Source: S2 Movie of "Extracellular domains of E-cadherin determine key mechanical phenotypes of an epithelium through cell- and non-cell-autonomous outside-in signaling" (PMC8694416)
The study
The authors express wild-type E-cadherin or chimeras of E-cadherin and cadherin-7 in S180 cells, which naturally lack cadherins, and test what the extracellular (EC) domains do in cell and tissue mechanics. All constructs keep the E-cadherin transmembrane and cytoplasmic regions and an eGFP tag.

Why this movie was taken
It shows the pillar-pipette assay. A fibronectin-coated PDMS pillar (right of each panel, 36.7 µm in diameter) holds the cells; a micropipette (left) grips the free end and is moved away by hand at about 3 µm/s. Pillar bending is the force readout. Bright-field, about 1 frame per s, playback 4 frames per s; no clock. Rows, top to bottom: E-cad, 77EEE, 777EE, EE7EE, 7777E (letters give EC1 to EC5; 7 = cadherin-7, red in the cartoon; E = E-cadherin, blue). Left column: two doublets joined in series by a 1 h contact. Right column: one pre-existing doublet (18 h contact). Printed nN values are the separation forces.

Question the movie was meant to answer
How do the cells, their contacts and the pillar behave during pulling, for each cadherin and contact age?

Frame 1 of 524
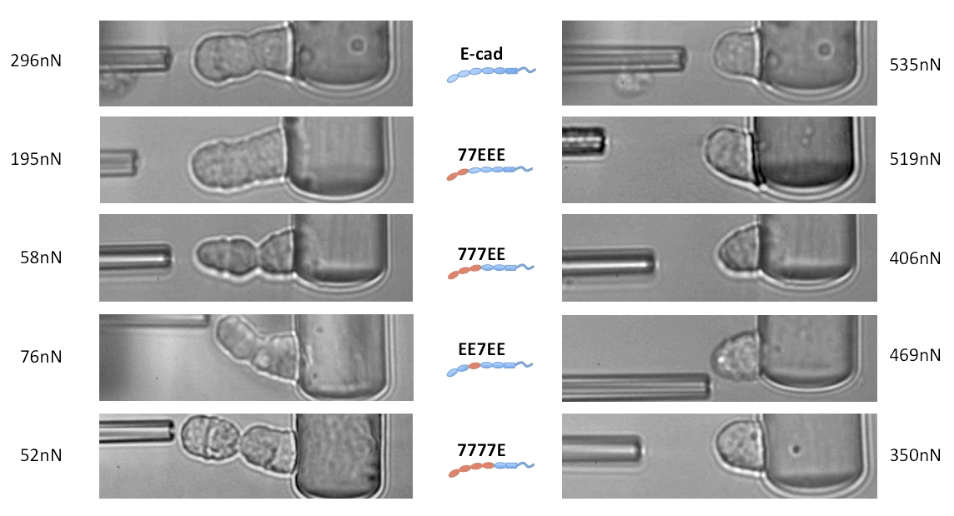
Each row pits one adhesion against another. S180 cells, which have no cadherins of their own, stick to each other only through the expressed construct, and its ectodomains bind across the contact. All constructs share the E-cadherin tail, which in other cells recruits catenins and links to cortical actin, so differences between rows should originate in the EC domains, provided expression levels match. Integrins presumably hold the innermost cell to the fibronectin-coated pillar. Pulling will load this chain in series, and its weakest link should fail first: the young contact, the older one, the pillar attachment or the pipette's grip.

Nothing is under load yet: every pipette is still free of the cells and the pillars look straight, so the shapes reflect the cells' own balance of adhesion and cortical tension. In the 1 h chains, E-cad and 77EEE cells have spread against each other, leaving only a shallow notch or almost none. 777EE and especially 7777E doublets meet at a narrow neck, probably the young contact, and EE7EE is also indented. The outer 7777E doublet still shows its internal boundary, so its older contact is far broader than the new one. The 18 h doublets are all compact domes pressed broadly onto the pillar, with little to separate the constructs before force is applied.

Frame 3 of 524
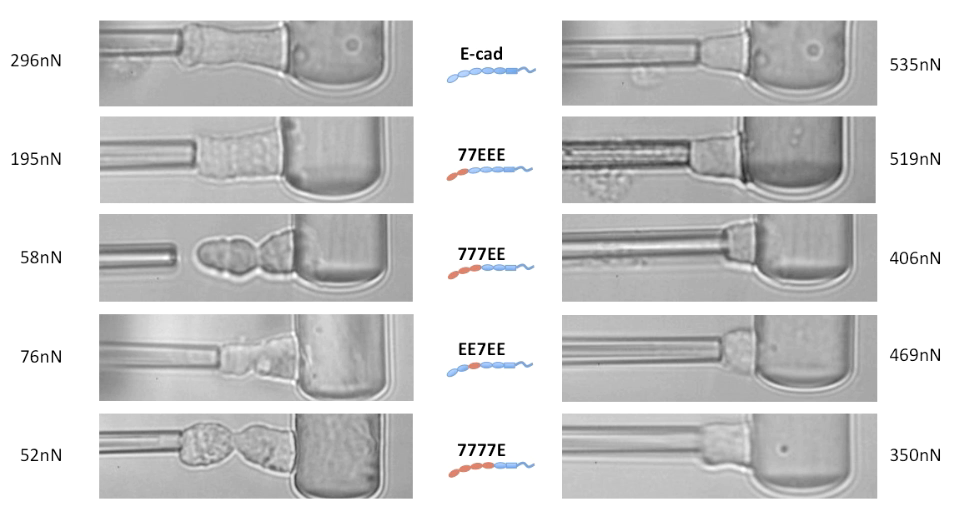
The pipettes have now captured the free ends of nine chains, and load is reaching the adhesions in several of them; only the 1 h 777EE chain is still untouched. Suction holds each outer cell across the pipette mouth, squaring off its rounded end and probably drawing some of it inside. The jump from free to gripped is too abrupt to read a loading rate from.

The 18 h E-cad, 77EEE and 7777E doublets taper from pillar to pipette, and their pillars have shifted a few micrometres toward the pull, so integrin attachments and cell contacts are both carrying force. In the 1 h E-cad and 77EEE chains the pillar shifts less, yet the cells form straight-sided columns, as if tension is spread over a broad contact. The 7777E chain keeps its narrow neck with the pillar barely displaced, and the EE7EE chain has swung into line while staying indented. Force there is concentrated on a small, probably young, contact. Nothing has separated yet.

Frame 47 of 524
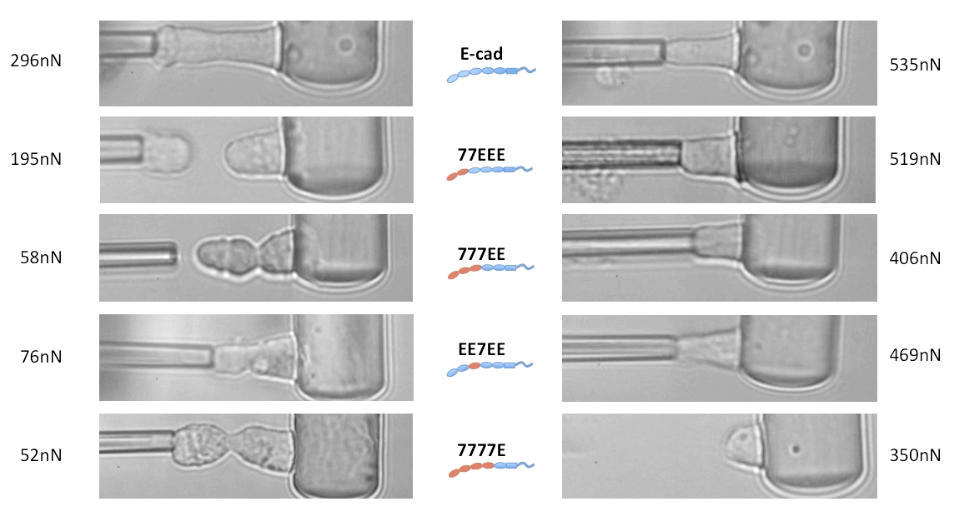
The cell-cell adhesion proves to be the weakest link in the first two chains to break. The 18 h 7777E doublet first stretches as a column, pulling the pillar toward the pipette. It then narrows into two cones joined tip to tip by a thin thread, with the pillar already partly sprung back, so most cadherin bonds have probably peeled away from the contact edge inward. After the break, the pillar recoils fully and the inner cell rounds up under cortical tension, still held by its fibronectin attachment.

The 1 h 77EEE chain splits near its middle, probably at the young contact, between one sampled view and the next. Its broad, smooth junction therefore did not guarantee mature strength.

The other 18 h doublets still hold: E-cad and EE7EE are drawn into long tapers, and 777EE is now bending its pillar. The 1 h E-cad chain lengthens without parting, while EE7EE and 7777E extend only slightly. Break order here partly reflects different pull timings, so strength must come from the printed forces.

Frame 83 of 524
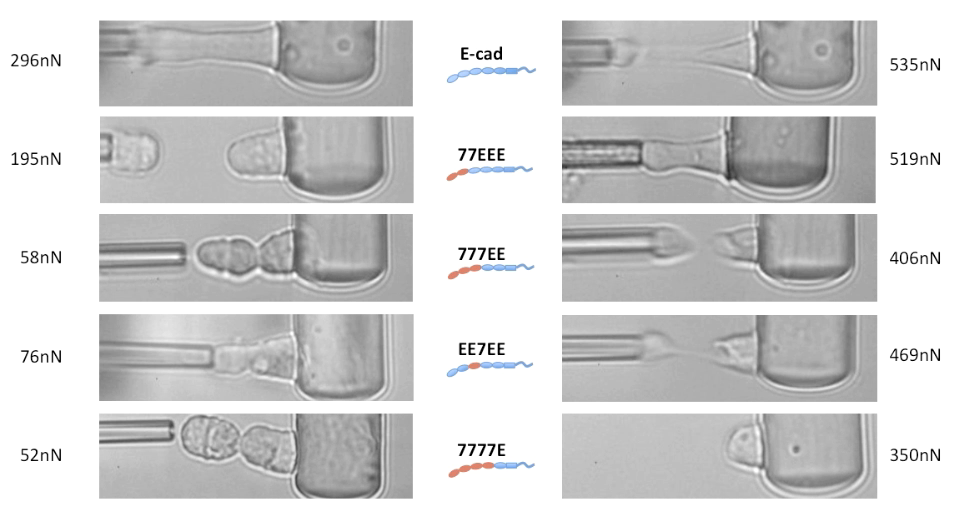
More cell-cell contacts give way while the fibronectin attachments survive, so the cell-cell link remains the weak point. Young and old contacts fail differently. The 1 h 7777E chain parts at its narrow neck with almost no pillar movement, as expected if few bonds had formed (52 nN). The 18 h EE7EE doublet, then 777EE, bend their pillars about 7 µm and split before the next view. Their halves are left as drawn-out cones, with a faint strand between the EE7EE cells, and the pillars recoil. Probably membrane and cortex were dragged out by a contact strong enough to deform both cells. In other separated doublets, such strands keep cadherins at their bases, suggesting that the link gives way inside the cell, between cadherin and actin, while the bonds between ectodomains hold (PMC3722483); bright field cannot tell which happens here.

The 18 h E-cad doublet bends its pillar most, about 9.5 µm, then collapses to a long cone and thin thread as roughly 8 µm of that bend is lost. By contrast, 18 h 77EEE reaches a similar bend and waists near its internal boundary, but still holds. The 1 h E-cad chain also holds.

The 7777E chain's reappearance intact beside a free pipette is almost certainly the clip restarting, not re-adhesion.

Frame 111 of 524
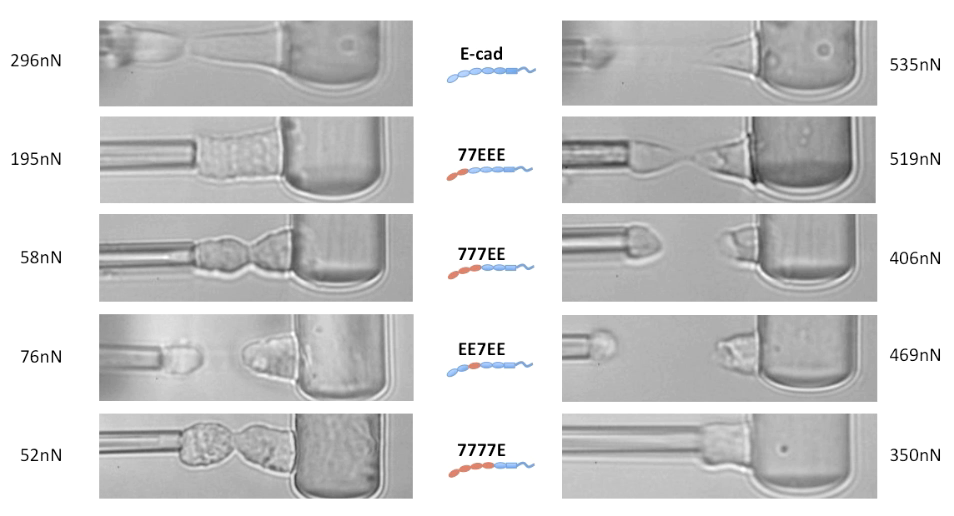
The strongest contacts now yield. The 18 h 77EEE doublet waists while its pillar stays bent about 9 µm, then collapses into two cones joined tip to tip, and the pillar springs back 8–9 µm. Most force-bearing links have therefore gone, probably because each failure shifts load onto the remaining ones, while the fibronectin attachment holds. The 1 h E-cad column likewise pinches near the pipette after much stretching, so even its 1 h adhesion deformed the cells. Its pillar gives back only about 2 µm and stays bent about 3 µm, so the pinched junction still carries well over half of its peak force. By contrast, the 1 h EE7EE chain has parted between one view and the next with almost no bend to lose (76 versus 469 nN at 18 h), so E-cadherin EC1–2 alone do not make a young contact strong.

After separation, the outer 18 h EE7EE cell rounds up and the outer 777EE cone shortens, probably through cortical tension, while the pillar-bound halves stay angular. The 1 h 777EE neck narrows under fresh load with less than 1 µm of pillar bending. The intact 1 h 77EEE and 18 h 7777E cells are restarted clips.

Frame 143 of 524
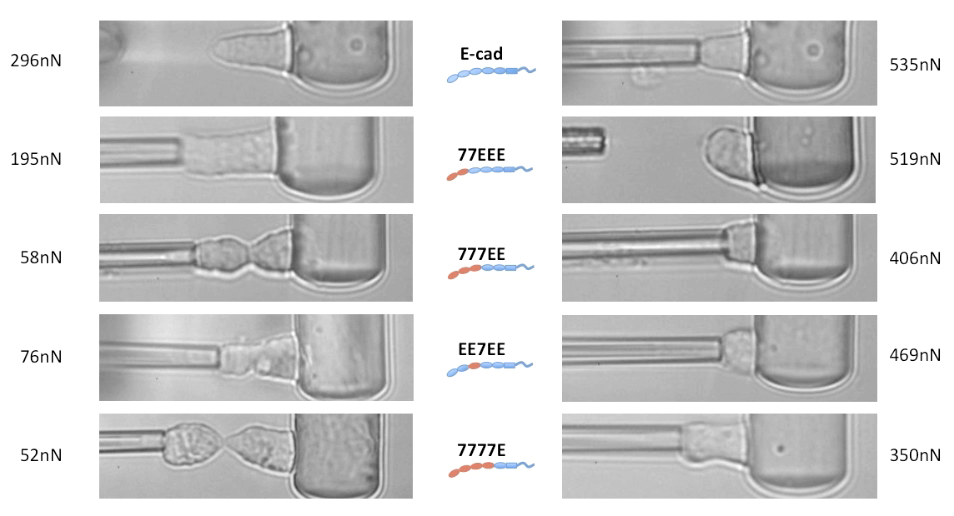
The last links now let go in the two contacts that were collapsing, and they carried very different loads. The 18 h 77EEE tether snaps at its tip with almost no further pillar recoil, so its force had already been lost. The outer cell shortens to a blunt cone while the pillar-bound cell stays pointed, possibly because its broad fibronectin attachment resists rounding; one view after the break is too little to test that. In the 1 h E-cad chain the pinched junction breaks and the pillar springs back about 3 µm more, so that junction still bore most of its load. The part left on the pillar retracts from a long taper to a blunt cone, as cortical tension would do once the load is gone. At 1 h E-cad outperforms 77EEE (296 versus 195 nN), but at 18 h they nearly match (535 versus 519), so the EC1–2 swap seems to cost early strength more than mature strength.

The other loaded chains are replays. The 7777E neck (1 h) thins with hardly any pillar bending, whereas 1 h 77EEE and 18 h 7777E stretch as columns and bend theirs. The 1 h 777EE chain is almost unchanged, its neck intact. The other intact cells, now including 18 h 77EEE, are restarted clips.

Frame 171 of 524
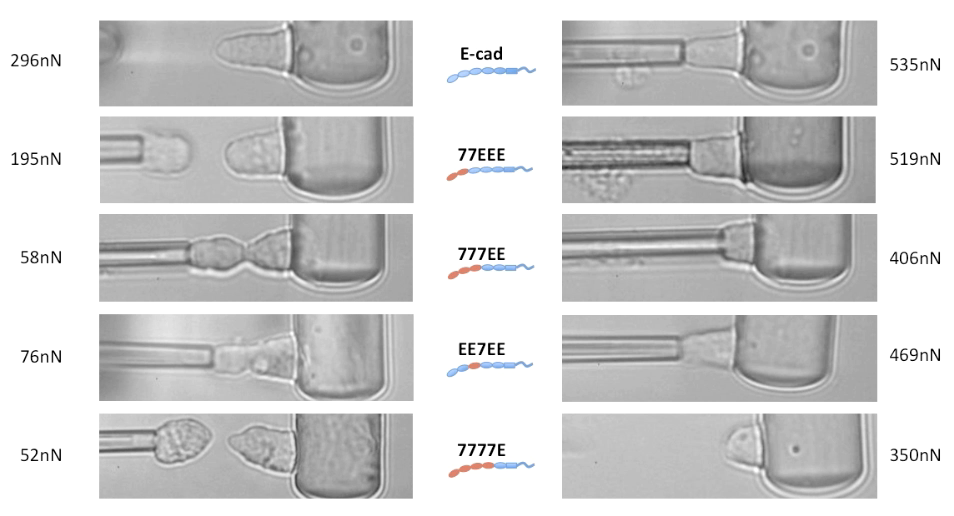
The same contrast shows again: force on the pillar builds only as far as the cell-cell contact can carry it. In the replayed 18 h EE7EE doublet the cells lengthen into a taper and drag the pillar about 7 µm further toward the pipette without parting, to almost 9 µm in all, so both the old contact and the fibronectin attachment carry a rising load. The 18 h E-cad doublet also tapers, with a pillar shift of about 2 µm.

The weaker links give way. The 1 h 77EEE column splits into blunt-ended cells and its pillar recoils 2–3 µm. The 1 h 7777E neck thins before separating, leaving pointed ends but hardly any recoil, so its few bonds can shape the adjoining cell surfaces without loading the pillar much. The 18 h 7777E cells are first drawn into tip-to-tip cones, and the survivor then rounds up, probably under cortical tension.

The 1 h 777EE neck still holds. The 18 h 77EEE doublet has restarted and is gripped again. These repeats are not independent trials.

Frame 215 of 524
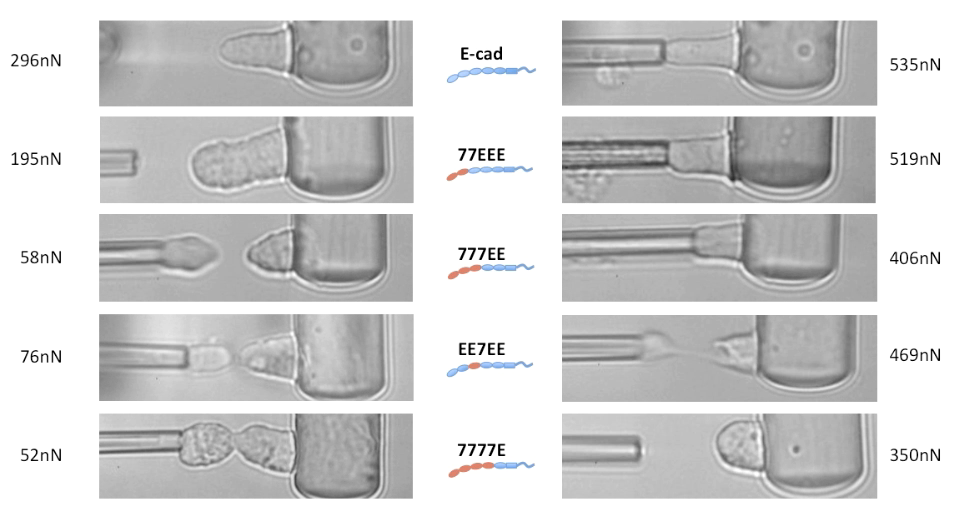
The 1 h 777EE chain finally parts, at the neck where its few bonds were concentrated. The neck persists under the pipette's pull, then fails between one view and the next, leaving two pointed cells and almost no pillar recoil. At 58 nN it joins EE7EE (76) and 7777E (52), against 195 for 77EEE and 296 for E-cad. The three weak young contacts share a cadherin-7 EC3, so that domain, more than EC1–2, seems to limit early strengthening, perhaps by slowing contact expansion or bond clustering; the movie cannot tell which. By 18 h 777EE reaches 406 nN, about sevenfold more, so the defect is largely, not fully, made up with time.

The replayed 18 h EE7EE doublet, last seen with its pillar bent almost 9 µm, has split, with a recoil of about 8 µm and a faint strand between the cones. Its 1 h counterpart parts with less than 1 µm of recoil, its blunt ends joined at most by a short, faint link. The 18 h E-cad, 77EEE and 777EE cells elongate as their pillars bend further, by about 1 µm for E-cad and 4 µm for the others, so their contacts still hold. Other intact chains are restarts.

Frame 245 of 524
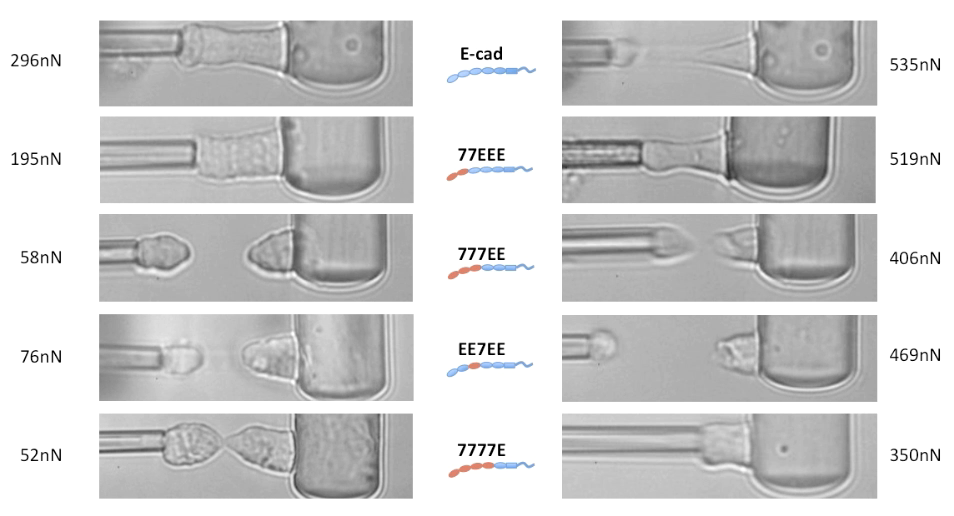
Mature adhesions fail only after the cells themselves have been pulled far out of shape. In replays of two 18 h doublets, E-cad and 777EE bend their pillars, then yield between one view and the next. The E-cad pillar springs back about 8 µm and the 777EE pillar about 6 µm, in line with their forces (535 versus 406 nN). The break looks different too. The 777EE halves part cleanly as short cones, whereas the E-cad cell on the pillar is drawn into a long cone with a faint thread toward the gripped cell. Probably the stronger E-cad contact let more cortex and membrane be dragged out, with the thread a tether too weak to bend the pillar visibly. The 18 h 77EEE doublet still resists: it lengthens and waists near its internal boundary. Its pillar bends to about 9.5 µm and then stops bending although the pipette keeps retreating, so the junction is now yielding rather than gaining load.

Once freed, the gripped 18 h EE7EE cell rounds up and its strand disappears, while its fibronectin-anchored partner stays angular. The gripped 1 h 777EE cell also shortens. The 1 h 7777E neck thins almost to a point with hardly any pillar bending. The 1 h E-cad and 77EEE chains and the 18 h 7777E doublet are restarts, now gripped again.

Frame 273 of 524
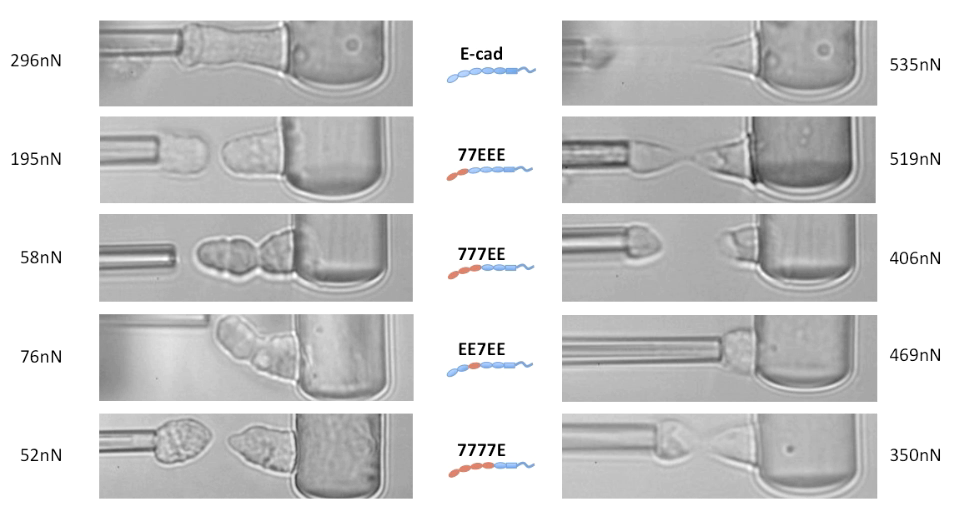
The cell-cell contacts fail first again, and the shape left by failure differs with contact age as well as strength. In replays, the 18 h 77EEE doublet, its pillar bent about 9 µm, collapses into two cones joined tip to tip as the pillar springs back 8–9 µm. The 18 h 7777E doublet stretches as a column and collapses into a similar shape, but gives back only about 3 of its 5–6 µm of bend, so its narrow bridge still holds some load. Even the weakest mature contact (350 nN) can thus draw both cells out, probably because its bonds are coupled to the cortex by the shared E-cadherin tail.

The two young contacts that break here leave no such bridge. The 1 h 77EEE column bends its pillar about 2 µm further, then splits into blunt-ended cells with a recoil of about 2 µm. The 1 h 7777E neck separates with almost none.

The 18 h E-cad thread lengthens and fades as the pipette retreats, with less than 1 µm of further recoil, as expected of a weak membrane tether. The freed outer 777EE cell (18 h) shortens. Both EE7EE pairs and 1 h 777EE restart.

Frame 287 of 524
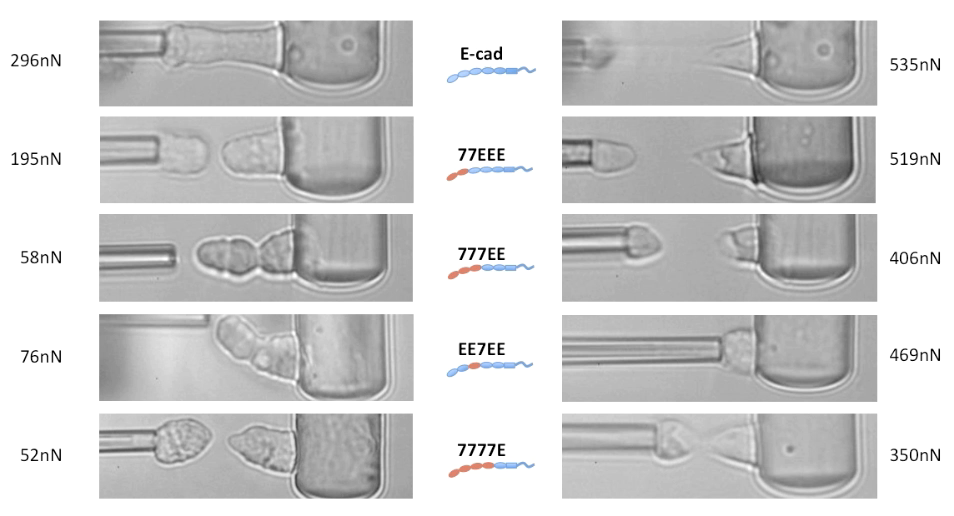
The last link between the 18 h 77EEE cells has let go, and it was carrying almost no load. The tip-to-tip bridge snaps and the pillar hardly springs back any further, so the force-bearing links had already failed in the earlier collapse. What remained was probably membrane, perhaps with a few bonds at the tip. The gripped cell shortens to a blunt dome, while its fibronectin-anchored partner stays pointed.

The 1 h E-cad chain (a replay) is the only one visibly gaining load. As the pipette retreats about 6 µm, the cells lengthen by roughly 4 µm and the pillar bends about 2 µm further. Its young contact is therefore strong enough to deform both cells and pillar.

The other chains sit on held images, so they say nothing about relaxation.

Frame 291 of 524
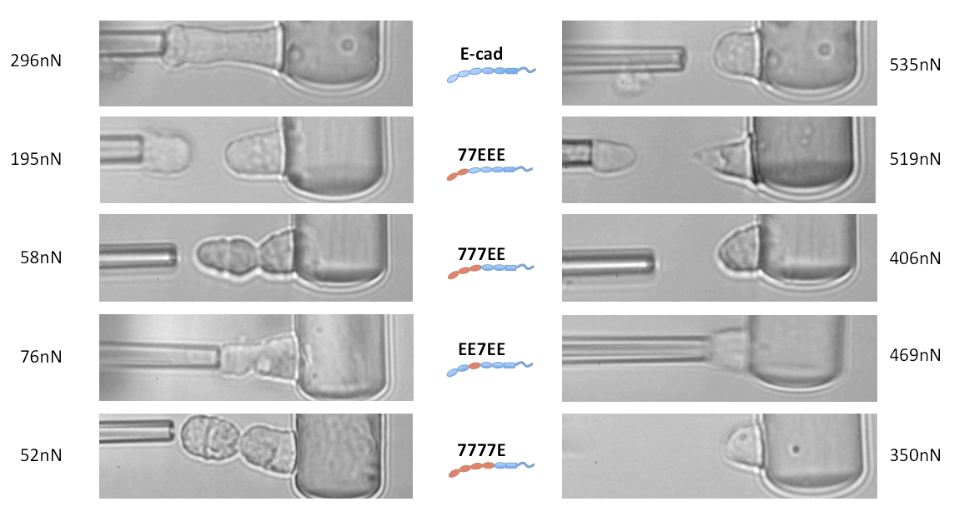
The last link in the 18 h 7777E doublet lets go, and this bridge was still bearing some load. The two cones joined tip to tip give way to a single blunt cell on the pillar, which springs back about a further 2 µm, some 40% of its peak bend. The 18 h 77EEE bridge broke with no such recoil, so a few cadherin bonds probably persisted at the 7777E tip. The survivor's shortening fits cortical tension acting once the pull ends, although the break itself falls between views.

Load is building on the mature EE7EE contact (a replay): the cells lengthen into a wide-based taper and the pillar bends roughly 3 µm further, so both the contact and the fibronectin attachment hold. The 1 h EE7EE chain, newly gripped and pulled into line, keeps its indentation and does not yet bend its pillar.

The separated inner 1 h 77EEE cell shortens slightly at its tip, probably relaxing. The 18 h E-cad and 777EE doublets and the 1 h 7777E chain restart; the rest are unchanged.

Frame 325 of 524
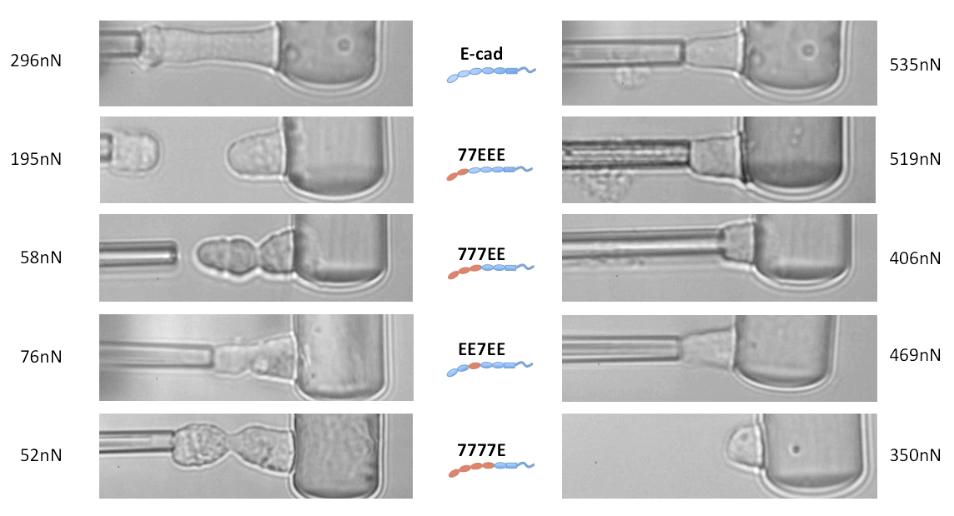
No contact fails here; load passes through each one in proportion to what it can bear. In the replayed 18 h EE7EE doublet, the pipette's retreat of about 10 µm is shared between stretching the two cells (nearly 6 µm) and bending the pillar (about 4 µm, to almost 9 µm in all), so contact, cortex and fibronectin attachment carry the same rising force. The 1 h EE7EE chain lengthens about 2 µm, keeps its indentation and barely moves its pillar.

The 1 h E-cad chain takes more of the pull in the cells: it lengthens about 7 µm as its pillar bends only 1–2 µm further. That need not mean softer cells, since two doublets in series offer more length to stretch under the same force.

In the 1 h 7777E chain, the young neck narrows while the outer doublet's older contact stays broad and the pillar barely moves, confirming where the weak link lies.

The other 18 h doublets, E-cad, 77EEE and 777EE, are gripped again and taper with slight to moderate pillar bending (2–6 µm). The 77EEE doublet's return is a restart.

